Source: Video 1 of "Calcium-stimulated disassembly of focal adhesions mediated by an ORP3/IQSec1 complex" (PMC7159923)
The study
The authors study how cells build and take apart focal adhesions, the integrin-based contacts that link the cell to the matrix beneath it, during migration. They use cultured human cells, mainly the metastatic breast cancer line MDA-MB-231, and deplete or re-express selected proteins, including IQSec1, an activator of Arf GTPases.

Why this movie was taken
It is the control, without IQSec1 depletion, for comparison with a movie of an IQSec1-depleted cell. The text does not say whether the control was mock-treated. The cell expresses GFP-paxillin (green), which marks focal adhesions. Cells were plated on fibronectin-coated glass and imaged live at 37°C by spinning disc confocal microscopy with a 60X objective. Single panel, one colour; caption: one frame every 15 s for 60 min. No clock is printed, and the file may contain repeated frames, so time per file frame is uncertain. Scale bar 10 µm.

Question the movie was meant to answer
How do the paxillin-labelled adhesions and the cell as a whole behave over the hour in a control cell?

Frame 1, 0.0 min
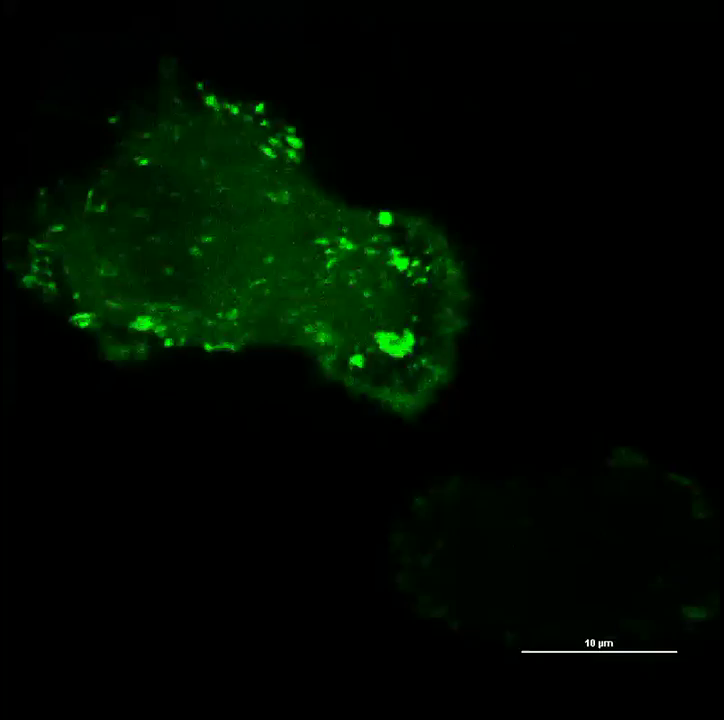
Focal adhesions are this cell's grip on fibronectin: integrins bind the matrix outside, while talin, vinculin and the adaptor paxillin link them to actin inside. In migrating cells generally, small adhesions form behind a protruding edge; some mature under actomyosin tension, and they must later come apart for the cell to move on. Arf GTPases regulate membrane traffic, and IQSec1 (also called BRAG2) promotes endocytosis of β1 integrins (PMC3769224), so this Arf activator could affect that release. In this control cell IQSec1 is not depleted, so the movie should show how assembly and disassembly run with the protein present.

The cell is already spread and attached at many sites, about 30 µm long, with a broad body joined to a smaller rounded lobe. GFP-paxillin is concentrated in clusters along the body's margins and in small spots beneath it, over a diffuse pool that is probably cytosolic. The smaller lobe has a faint, ruffled rim, with its strongest paxillin patches set a few micrometres inside. That resembles a lamellipodium with older adhesions behind it, but a retracting edge could look similar, and one frame cannot give direction. The largest patch, over 2 µm across, may be several merged adhesions or a paxillin aggregate; turnover should help distinguish these. A neighbouring cell is much dimmer, probably because it expresses less GFP-paxillin.

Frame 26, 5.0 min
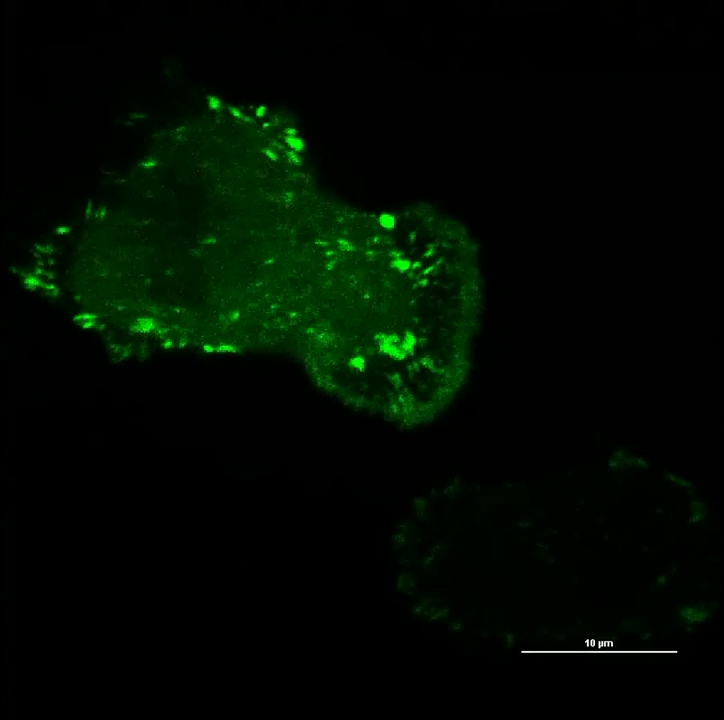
The smaller lobe is the cell's leading edge: its margin moves outward by about 1 µm and becomes a smoother, continuous rim, favouring a lamellipodium over the retracting edge left open earlier. The push probably comes from branched actin polymerisation, which this label does not show. Behind the rim, small paxillin spots become clearer and more elongated, roughly pointing toward the edge, as expected when new adhesions engage actin and come under tension. The sharper image may account for some of this.

The older, large patches barely move as the edge passes farther ahead, consistent with anchorage to fibronectin. The largest looks more divided at its inner side, but its total paxillin has not fallen, so this is more likely separate adhesions becoming resolved in the sharper image than disassembly.

At the opposite end, the diffuse paxillin-containing cytoplasm draws inward while adhesions stay near their original positions, some now beyond the main body. The rear is probably contracting or thinning before its attachments release.

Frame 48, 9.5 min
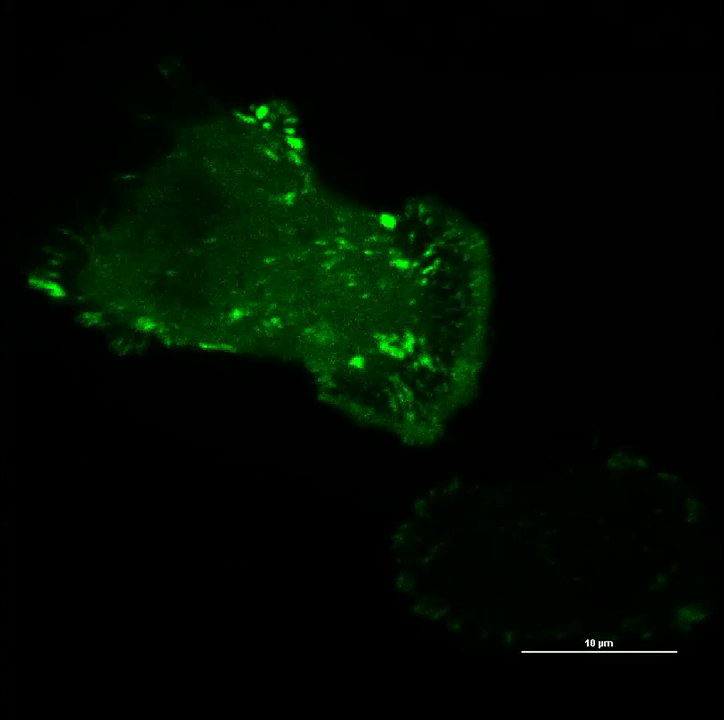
The rear of the cell is now taking its adhesions apart, the release step anticipated earlier. Along the rear flank, several paxillin streaks fade progressively, mostly in place, while the cell body draws in past them. A bright adhesion at the upper rear margin disappears by about 8.7 min. Adhesions elsewhere stay bright, so photobleaching alone cannot explain this loss. At the tail tip, the outermost paxillin is lost and the remaining cluster condenses into a streak that shifts slightly inward, probably an adhesion sliding under actomyosin pull. The cell therefore seems to combine disassembly in place with sliding.

The front keeps advancing, by roughly 0.5–1 µm, and widens at one corner. Rows of fine paxillin spots now lie just behind the rim, consistent with nascent adhesions forming under the new lamellipodium.

The large patch behind the front stays in place and keeps most of its area, but its paxillin has fallen by about a quarter since 5 min while the cell's total signal has not. Slow disassembly has therefore begun here too, although whether the patch is merged adhesions or an aggregate remains unresolved.

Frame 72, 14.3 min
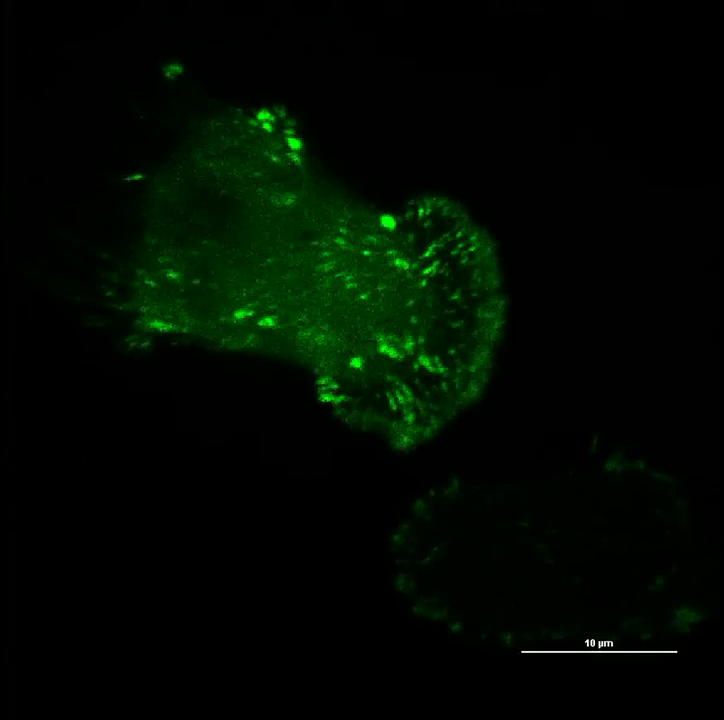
The cell's rear detaches and retracts. The outer tail adhesion loses paxillin over about 4 min, breaking into faint streaks largely in place, and a flank streak is gone by about 11.9 min. The main rear margin moves in by about 3–4 µm in steps, with a rapid pull after 13.5 min once the tail grip is faint. This order suggests that adhesion loss let contractile tension shorten the rear. One surviving rear adhesion shifts about 1 µm inward, consistent with sliding.

Two paxillin sites outside the upper rear brighten, perhaps because they now bear more load, though a focus change could contribute. Loss and reinforcement therefore occur together.

The front advances about 1 µm, slower than the final rear pull. Behind it, fine spots grow into longer adhesions aligned roughly toward the edge, indicating maturation. The large patch now thins and separates into smaller pieces, favouring merged adhesions over an inert aggregate.

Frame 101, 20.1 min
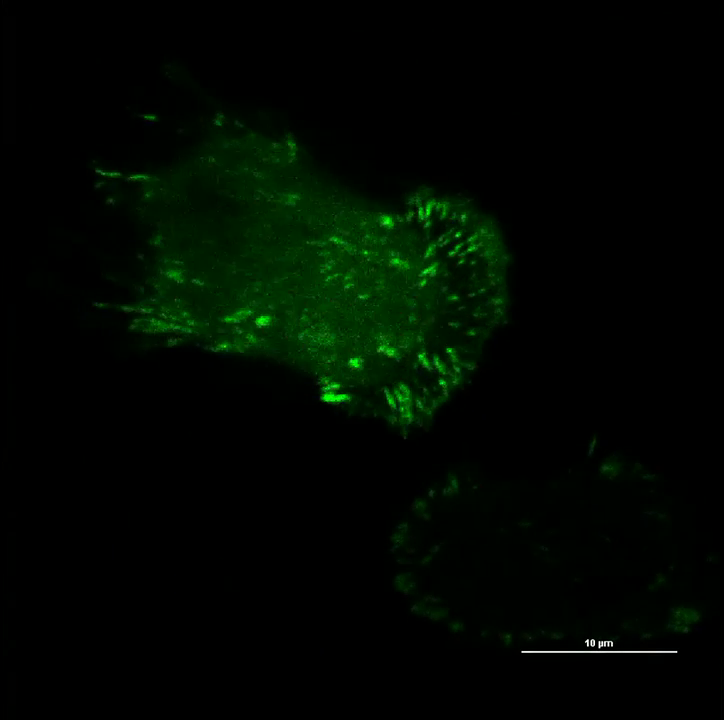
The front's advance runs out unevenly while its grip matures, and the rear finishes retracting and starts replacing adhesions. The lower corner turns back first, from about 16 min, and withdraws nearly 1 µm. The middle of the edge still gains about 0.5 µm, peaks near 19 min and then slips back slightly, while the upper side keeps advancing, by up to 1 µm. The paxillin-poor band behind the edge gains elongated adhesions, many now close to the margin and pointing toward it. Protrusion is probably falling to match retrograde actin flow, from the lower corner upward, giving adhesions time to grow under tension.

The older adhesions keep turning over. The bright cluster at the upper rear margin fades steadily, mostly in place, over about 5 min, and the outermost rear site is nearly lost by 19–20 min. The large patch behind the front loses about another half of its paxillin, while a flank adhesion below it consolidates into a bright streak, so general bleaching does not explain the losses.

The rear margin completes its fast pull, another 1–2 µm, by about 15 min and then almost stops. From about 17 min, thin paxillin streaks appear or lengthen outward beyond the body, probably new adhesions or paxillin recruitment along retraction fibres, though a lower focal plane could also reveal them.

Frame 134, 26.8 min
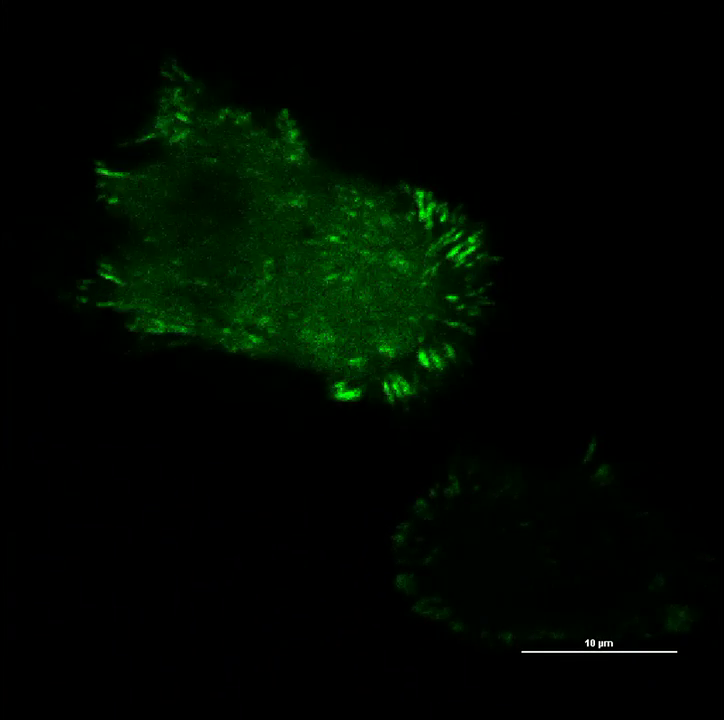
The cell is losing its front-rear polarity: protrusion stops at the old front and restarts at the former rear. The leading margin withdraws about 1 µm, and about 2 µm at its lower corner, and the smooth lamellipodial rim is gone. Many fine adhesions there disappear, leaving fewer, thicker ones, some now almost at the margin. Protrusion has probably fallen below retrograde flow and contraction. The bright flank adhesion shifts nearly 1 µm along the lower margin, toward the old front's tip rather than toward the cell body. Sliding along a contractile margin, or loss at one end with growth at the other, could both produce this.

At the former rear, paxillin-containing cytoplasm spreads back out by 2–3 µm between the streaks. From about 23 min, and fastest after 24.6 min, an upper corner extends and fills with small new adhesions. This gradual, local growth favours real assembly over the focus change considered earlier, so the rear's halt was the start of re-spreading, not just a pause.

Beneath the body, several bright adhesions fade largely in place, possibly freeing paxillin for reuse, though the current frame's higher diffuse signal also lowers their contrast.

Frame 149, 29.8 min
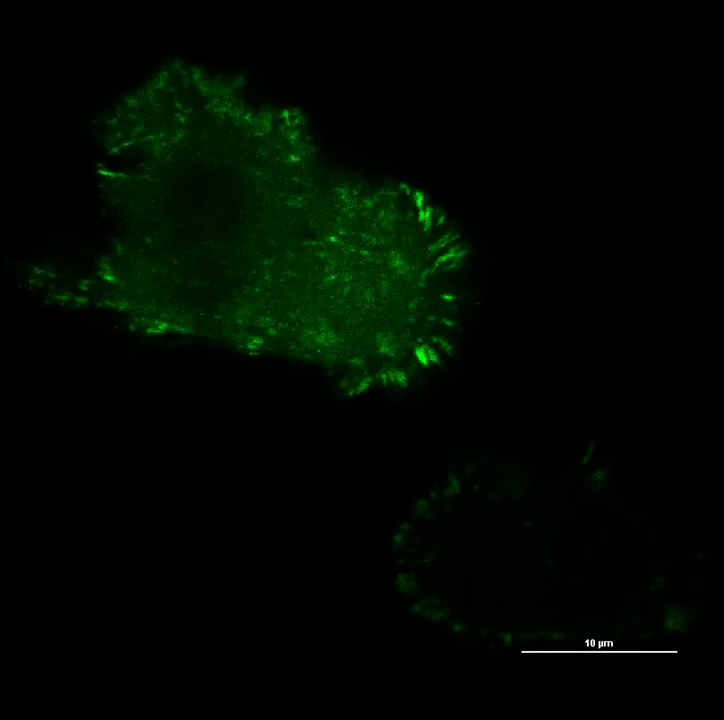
The cell is now reversing its polarity: the former rear protrudes in two places while the old front retracts. The upper corner broadens sideways by about 3 µm into a fan lined with small adhesions, mostly after 28.2 min. A second, narrow process grows about 3 µm from the former tail. Faint paxillin-containing cytoplasm reaches out there by 28.2 min, and distinct adhesions follow by 29.4 min, consistent with actin-driven protrusion first and new integrin contacts after. A persistent streak between them stays fixed, probably anchoring the edge that lags behind.

At the old front, the margin withdraws steadily by about 1–1.5 µm. Outer adhesions fade, while survivors bend or shift slightly inward, suggesting both disassembly and sliding. The bright flank adhesion breaks into dim pieces within about 1–2 min, losing half its peak paxillin signal as it shifts farther along the margin, and its neighbour fades while moving inward, yet the adhesion ahead of them stays bright. Release is therefore local, not general bleaching. Contraction has probably become stronger here as protrusive signalling moves to the opposite end, though neither is labelled.

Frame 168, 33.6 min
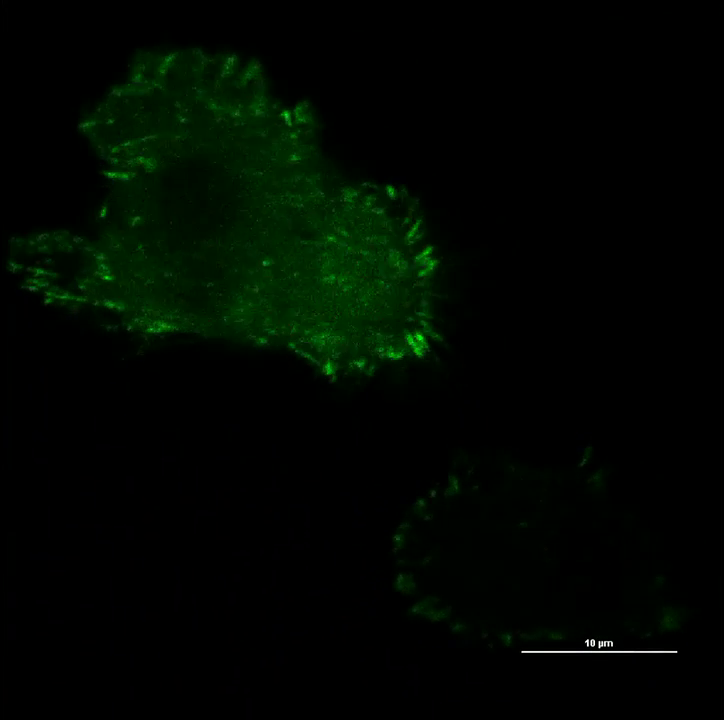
The cell consolidates its reversed polarity: the former rear protrusions gain adhesions while the old front is pulled in steadily by 1–2 µm, its lower corner fastest after about 32 min. The surviving adhesions at the old front move inward with the margin and shorten, the central pair by about 1.5 µm. Smaller neighbours fade, as does the upper cluster after about 32.4 min. Sliding under contraction therefore now contributes more than disassembly in place. Adhesions on the near side of the neighbouring cell hardly move, ruling out stage drift. Faint spikes left outside the retracting margin are probably retraction fibres.

At the opposite end, the upper fan advances about 1 µm and, from about 31.8 min, its small adhesions give way to longer, radial ones, suggesting maturation under tension. The narrow tail process widens into a small lamella: faint cytoplasm spreads beside its streaks by 31.8 min, then adhesions line its new rim by 33.6 min, again protrusion before attachment. The streak between the two protrusions, previously fixed, now slips inward by about 0.5 µm, so it is not a rigid anchor.

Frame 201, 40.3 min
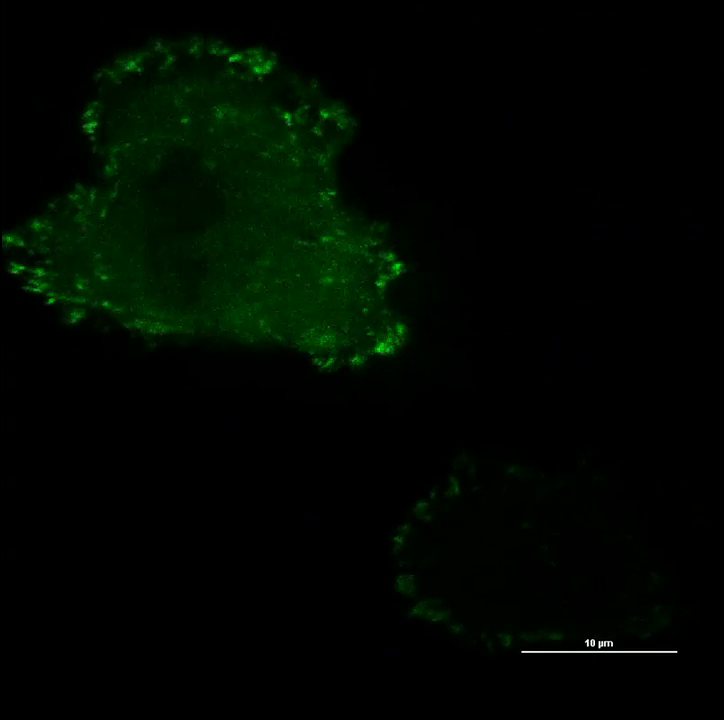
The cell now protrudes along a broad new front covering most of the former rear, while the old front shortens as its trailing end. The notch between the upper fan and the tail lamella fills with paxillin-containing cytoplasm, and small adhesions line its edge from about 37 min. The upper fan advances nearly 1 µm. Its long radial adhesions and side streaks mostly give way to short patches at the rim by 37 min, so the maturation noted earlier was transient. At the fan's flank facing the old front, a bright adhesion stays fixed while the margin moves 2–3 µm beyond it and new adhesions form ahead, again consistent with protrusion over a stationary grip.

The old front withdraws 2–3 µm, but not evenly. Its upper side moves fastest between 34.6 and 37 min and then slows, its lower corner recedes less than 1 µm, and the middle keeps drawing in by about 3 µm through the whole interval. The upper adhesions fade, while the survivors slide inward and cluster into two compact groups. The margin between them bows inward, probably because contraction pulls on membrane held at those two sites. Adhesions on the neighbour's near side stay put, which excludes drift.

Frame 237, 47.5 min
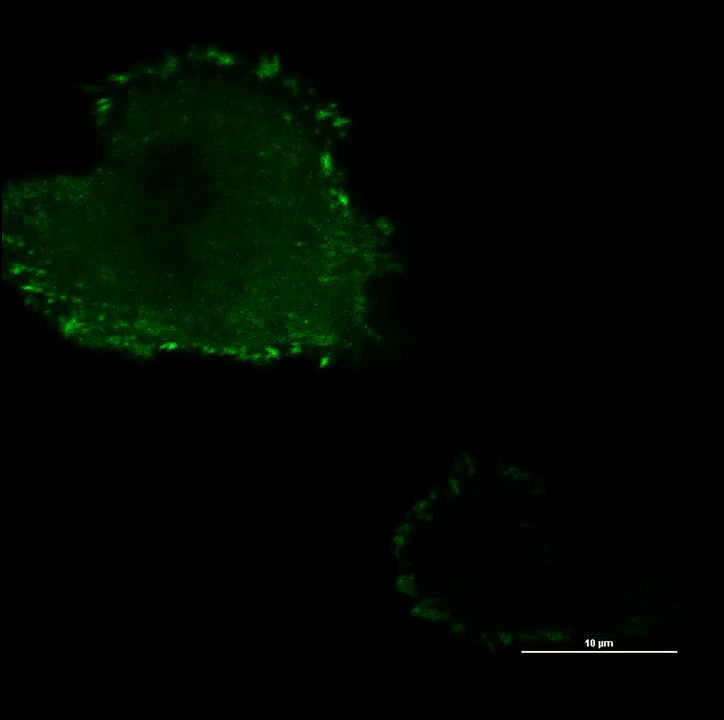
The old front is now behaving as a true rear: its last strong grips give way and the margin follows. Of its two compact adhesion groups, the upper fades largely in place from the start of the interval, fastest between 42.7 and 43.9 min. The lower slides inward by 1.5–2 µm while it shrinks to a streak. It loses paxillin steadily throughout, about half by 43 min, and only a trace remains after 46.3 min, so sliding and disassembly proceed together. In other cells, a local rise in myosin-driven traction can make an adhesion slide inward and come apart rapidly (PMC11217342); myosin is not labelled here. This end retracts about 2 µm, leaving one small adhesion almost fixed, so release remains selective.

Protrusion has concentrated in the former tail's lamella, whose upper edge spreads by about 3 µm, mostly before 45 min, and reaches beyond the field. The upper fan instead stalls and withdraws slightly, keeping fewer, more separate adhesions; the fixed adhesion behind its flank largely disappears. The lobes may be competing for protrusive activity.

Along both sides, new adhesions assemble. Those between fan and old front brighten progressively, while a row forms as the opposite margin creeps outward, probably stabilising the sides as the rear retracts.

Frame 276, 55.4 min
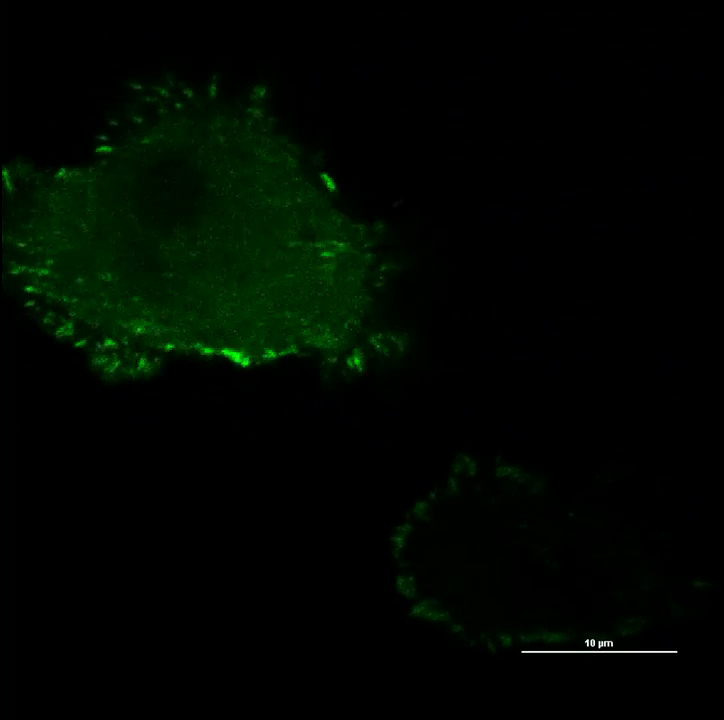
The cell again redistributes protrusion: the upper fan collapses while two small lobes sprout from the lower margin. The fan withdraws about 2 µm at its tip and more than 3 µm on the flank facing the old front, mostly after 50 min. Its broad rim adhesions shrink to separate, roughly radial spots, some beyond the main body, suggesting contraction now outpaces protrusion there. Along the same flank, one adhesion fades after 52.8 min while its neighbour slides about 1.5 µm along and inward with the straightening edge, so release and sliding again act side by side.

On the lower margin, one lobe bulges gradually from 48.7 min to about 1.5 µm, packed with fine adhesions. Another grows from the old front's lower corner, fastest after 54 min. The edge between them stays put while its separate adhesions join into a bright streak parallel to it, probably reinforced by actin bundles pulling along that margin.

The old front is therefore not the settled rear I described; it can protrude again. Adhesions on the neighbour's near side stay put, ruling out drift.

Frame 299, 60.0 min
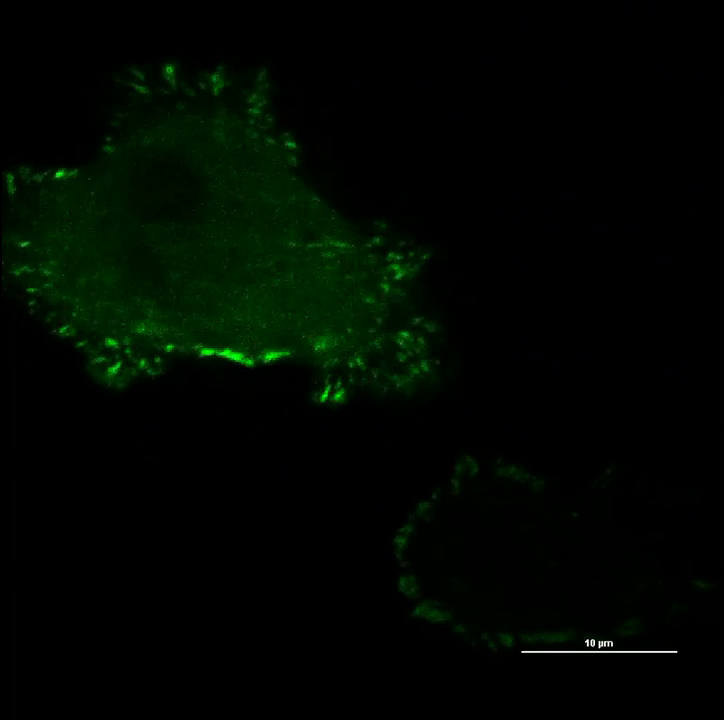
The cell re-protrudes at its old front while dismantling the flank adhesion that slid during the previous interval. That adhesion fades nearly in place, mostly by 56 min, and is gone by about 57 min, so sliding ended in disassembly. The edge there stays straight, and new adhesions brighten higher up the flank from about 57.6 min.

The old front advances about 2 µm and its lower corner about 3 µm, and both fill with small adhesions. A narrow process below the corner first shows faint spots near 57 min, which brighten into streaks pointing outward by 58.4 min, probably nascent adhesions maturing under tension. The long marginal streak beside it hardly moves, consistent with a stable contractile edge.

The upper fan's collapse was only partly reversed: its tip regains about 1 µm, with thicker radial adhesions, but its flank facing the old front does not recover. Over the hour, this control cell therefore builds and releases adhesions repeatedly as protrusion shifts around its edge, rather than migrating persistently in one direction.

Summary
Focal adhesions couple fibronectin-bound integrins to actin, so the cell moves only if it can both build and release them. GFP-paxillin shows this cell doing both throughout. Until about 16–21 min one lobe advanced as a lamellipodium, with fine adhesions forming and elongating behind its rim; its lower corner turned back first and its upper side last. Meanwhile rear adhesions faded or slid and the tail pulled in, fastest between 13.5 and 15 min. From about 23 min polarity reversed: the former rear re-spread, while the old front retracted until about 47 min, its adhesions sliding inward and losing paxillin. After 48 min protrusion moved again, to the lower margin and then back to the old front. At 60 min the old front's margin was still about 1.5–3.5 µm short of its starting position. The cell's centre had moved about 4 µm forward and then about 7 µm back, ending about 2 µm behind its start, although part of the cell leaves the field. Contraction and actin polymerisation probably drove these changes, but neither was labelled.

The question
In this control cell, adhesions assemble at protruding edges, elongate, then fade in place or slide before or while fading, often within several minutes to about 20 min as labelled. Even the large patch present at 0 min has lost about half its paxillin by 14.3 min and three quarters by 20 min, leaving only small remnants. The cell repeatedly changes direction rather than migrating persistently. The movie shows this behaviour clearly, best in the frames at 14.3 (front assembly, tail release), 29.8 and 40.3 (reversal) and 60.0 min (re-protrusion).

After ten successive images, 58% of the adhesion area is still occupied by adhesions (about 26% by chance), against 94% in the companion movie of an IQSec1-depleted cell; after forty images it is 26% (17% by chance) against 83%. This fits slower turnover without IQSec1, but the comparison rests on one cell each. It also has an exception: on the near side of the dim neighbour in this control culture, 92% persists over forty images. The answer is therefore partial. Absolute rates are uncertain too: the file holds only 100 distinct images, each repeated about three times, and at the stated 15 s interval they would span 25 min rather than 60. The depleted movie holds about 240. The labelled durations could be about 2.4 times too long, while the order of events is unaffected.

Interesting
1. The dim neighbour keeps the adhesions on its near side almost fixed from 5 to 60 min, while a patch on its far side slides inward by about 2 µm and fades by about 40 min as that margin withdraws. Two sides of one cell differ, so GFP-paxillin level cannot be the only cause; local tension or edge movement may set turnover. The persistence is clear, the cause unknown. Test: measure lifetimes against edge velocity and traction, using endogenously tagged paxillin.

2. Separate adhesions along the lower margin join into a long streak parallel to the edge by 60 min. It may anchor a contractile actin arc. The streak is clear, the arc a guess. Test: image actin and myosin II, then cut the arc by laser or inhibit ROCK.

3. The old front stalls shortly before the former rear re-spreads, and lobes later alternate. They may compete through membrane tension or Rac activity; in neutrophils, protrusion raises membrane tension, which inhibits actin assembly at a distance and prevents secondary fronts (PMC4900667). The order is fairly clear, competition here speculative. Test: photoactivate Rac in one lobe while imaging a tension or Rac reporter in the others.

